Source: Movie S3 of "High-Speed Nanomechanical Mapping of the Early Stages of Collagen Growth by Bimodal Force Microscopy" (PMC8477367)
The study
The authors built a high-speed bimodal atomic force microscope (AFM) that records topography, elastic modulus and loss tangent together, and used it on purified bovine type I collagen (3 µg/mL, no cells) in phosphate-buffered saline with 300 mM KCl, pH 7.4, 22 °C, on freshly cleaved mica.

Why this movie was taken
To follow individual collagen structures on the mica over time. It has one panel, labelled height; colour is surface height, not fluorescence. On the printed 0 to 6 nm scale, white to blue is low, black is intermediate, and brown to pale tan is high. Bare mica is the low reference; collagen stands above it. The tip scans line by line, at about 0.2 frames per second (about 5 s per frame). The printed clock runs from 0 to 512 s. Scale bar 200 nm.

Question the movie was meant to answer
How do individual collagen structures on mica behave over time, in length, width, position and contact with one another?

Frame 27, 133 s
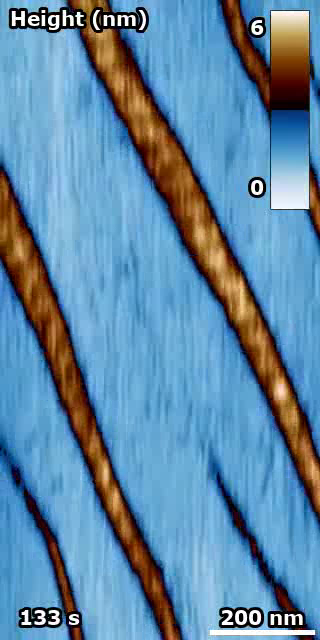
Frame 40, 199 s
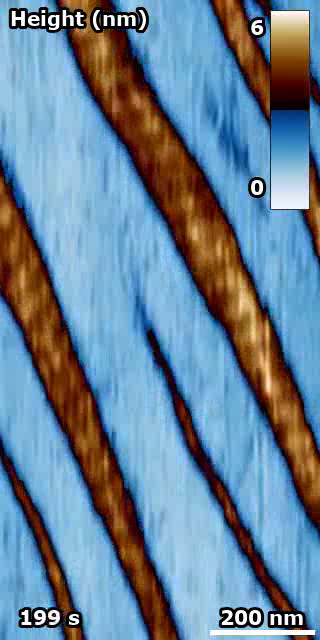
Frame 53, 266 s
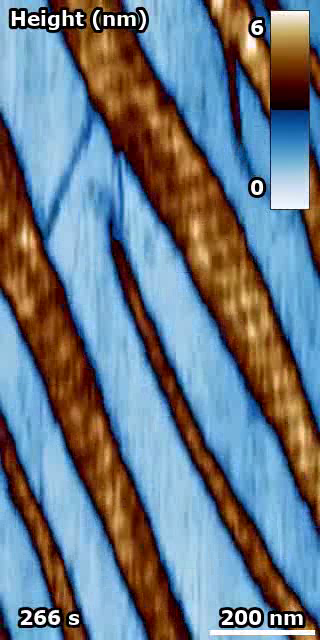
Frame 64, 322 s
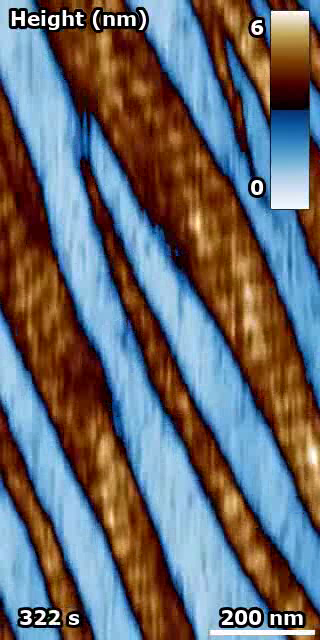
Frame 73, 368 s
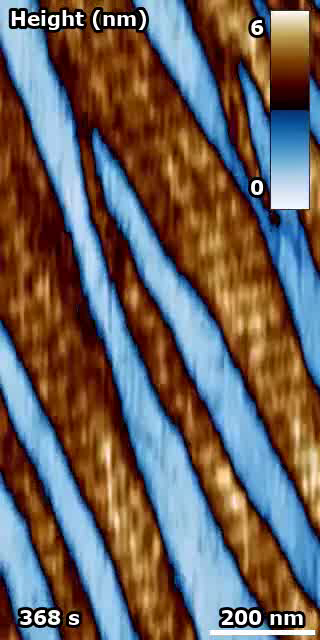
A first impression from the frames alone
A faint off-axis line persists without growing, and a high spot and a join later appear at the same place. Seen: a very faint short line, tilted opposite to the strand axis, lies between the middle and long strands at about 133-143 s. It seems to recur at nearly the same place in several scans to about 230-245 s (frames 27, 29, 32, 41, 43, 46, 49). It never thickens, while nearby aligned strands grow. The notes do not mention it. Much later, the middle strand bulges and has an unusually high spot close to the line's former foot (from about frame 72). The second middle-long join forms there at 455-481 s. Inference: a single off-axis molecule may stay on mica yet be incompetent for packing, so misaligned molecules could fail at growth rather than at binding. It might also have pinned or seeded the later join. The co-location may be chance, and I cannot follow the line continuously between about 250 and 455 s.

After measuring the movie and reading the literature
Faint tilted collagen thread shifts, vanishes, pins nothing
One very faint, tilted thread really lies on the mica between two growing collagen strands for about 150 s, but it does not stay at one place and is gone about 200 s before the strands join nearby, and the join begins as a different tilted bridge that does thicken.

Against the reading first: the raw and retrace data needed for a firm test are not available, there is one line in one experiment, and some measures were weak. Free search in single frames often did not beat its null, and in windows 21-26 and 26-31 the patch-wide null exceeded the line because of a growing strand tip.

Collagen strands here nearly all grow along one axis. The first reader saw a faint line tilted the other way, proposed that misaligned molecules bind but cannot pack, and asked whether it seeded a later join.

The line is real. At fixed, drift-corrected sites it reaches threshold in 23 of 30 frames from 21 to 50 and in 0 of 14 outside, and it is plain by eye. Movie S1 contains the same region; its loss-tangent panel shows the line in about 7 of 16 frames, its modulus panel does not. This is a second channel, not a second experiment. The line is about 100-130 nm long and apparently 0.3-0.5 nm high, about 35 degrees off the strands. That is short and low for a triple helix, so what it is remains inferred.

It does not stay in place. From frame 31 to 32 the signal leaves one site for another about 50 nm away, while landmarks move smoothly. Wobble in frames 24-25 and weak early-site scores in frames 39-42 mean that a single clean hop is not shown; replacement or tip pushing is possible. It then disappears with the mica still bare.

The link to later events is not supported. No line is detected for about 200 s. After correction for up to 15 px of drift, the join lies 45-60 nm from the early centre but 80-110 nm from the last site; a random place would be that close to the early site one time in five. The high spot is inside the strand, 40-50 px away, and other strands are as high.

The join, one event, starts in frame 90 as an off-axis bridge where the gap is wide, and thickens by frame 97. An S1 off-axis filament also gains height overall. So 2 of 2 other off-axis structures measured grew; only this line did not. A general packing rule is therefore not supported.

The source paper already reports off-axis structures that vanish unmatured, including structure 2 in Fig. 4 from this movie. What is left is a fainter instance with a shift of position, cause unknown.

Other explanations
1. Mica step or scratch: against, absent to about frame 20, shifts relative to landmarks, vanishes. About 0.05.
2. Scan streak or tip artefact: for, only about 11 deg from the fast-scan axis and weak in single frames; against, recurrence and loss-tangent visibility. About 0.1.
3. The line pinned or seeded the join or high spot: for, the bridge is also off-axis and near the early foot; against, about 200 s (frames 51-89) with no detected line, last site 80-110 nm away. A random place along the 240 px searched falls this close to the early centre in 20% of cases, 27% for either site, so the proximity is not significant. About 0.05.
4. Misaligned collagen in general cannot grow: counted against by 2 of 2 other off-axis structures measured, the frame 90-97 bridge and one S1 filament whose peak goes from 0.49 to 0.77 while its base rises 0.17 to 0.25 (net gain, not monotonic: 0.44 at frame 34). For: this line, 1 of 1, did not thicken, and the paper's structure 2 did not mature. About 0.05 as a rule.
5. Two threads rather than one moving: not excluded at 5 s per frame; wobble at frames 24-25 and partial return at 39-42 make a single clean hop less certain. Lies inside the best explanation, about 0.4 of it.
6. Tip pushed it: not excluded; 18 nN on mica in the legends. Untested.

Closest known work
PMC8477367 (opened; nearest, the source): same, off-axis thin collagen that bridges or vanishes unmatured, in this same movie; left as new, only this fainter line, its shift of about 50 nm, and a late off-axis bridge that thickens.
PMC12123461 (opened, passages): HS-AFM of peptide nanowires leaving MoS2 and graphite; same, loss of individual structures; differs, other molecule and surface.
PMC11476711, PMC12987978, PMC13463538 (found by search, not opened; abstract openings only): oriented amyloid fibrils, protein nanorods, and single collagen molecules on mica; leads, not tests.

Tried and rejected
Modulus panel: line not visible. Template registration to S1: a first false match, a run with no output, later two solutions one D-band apart in early frames; a fixed crop with landmark drift was used, and drift boxes differ by up to a few S1 px across the field, so distances carry that error. Free single-frame line search did not separate the line from its negative null. Guess at exact overlap of join and line in raw frames: rejected after drift correction. Whole-patch search in windows 21-31 chose the growing tip.

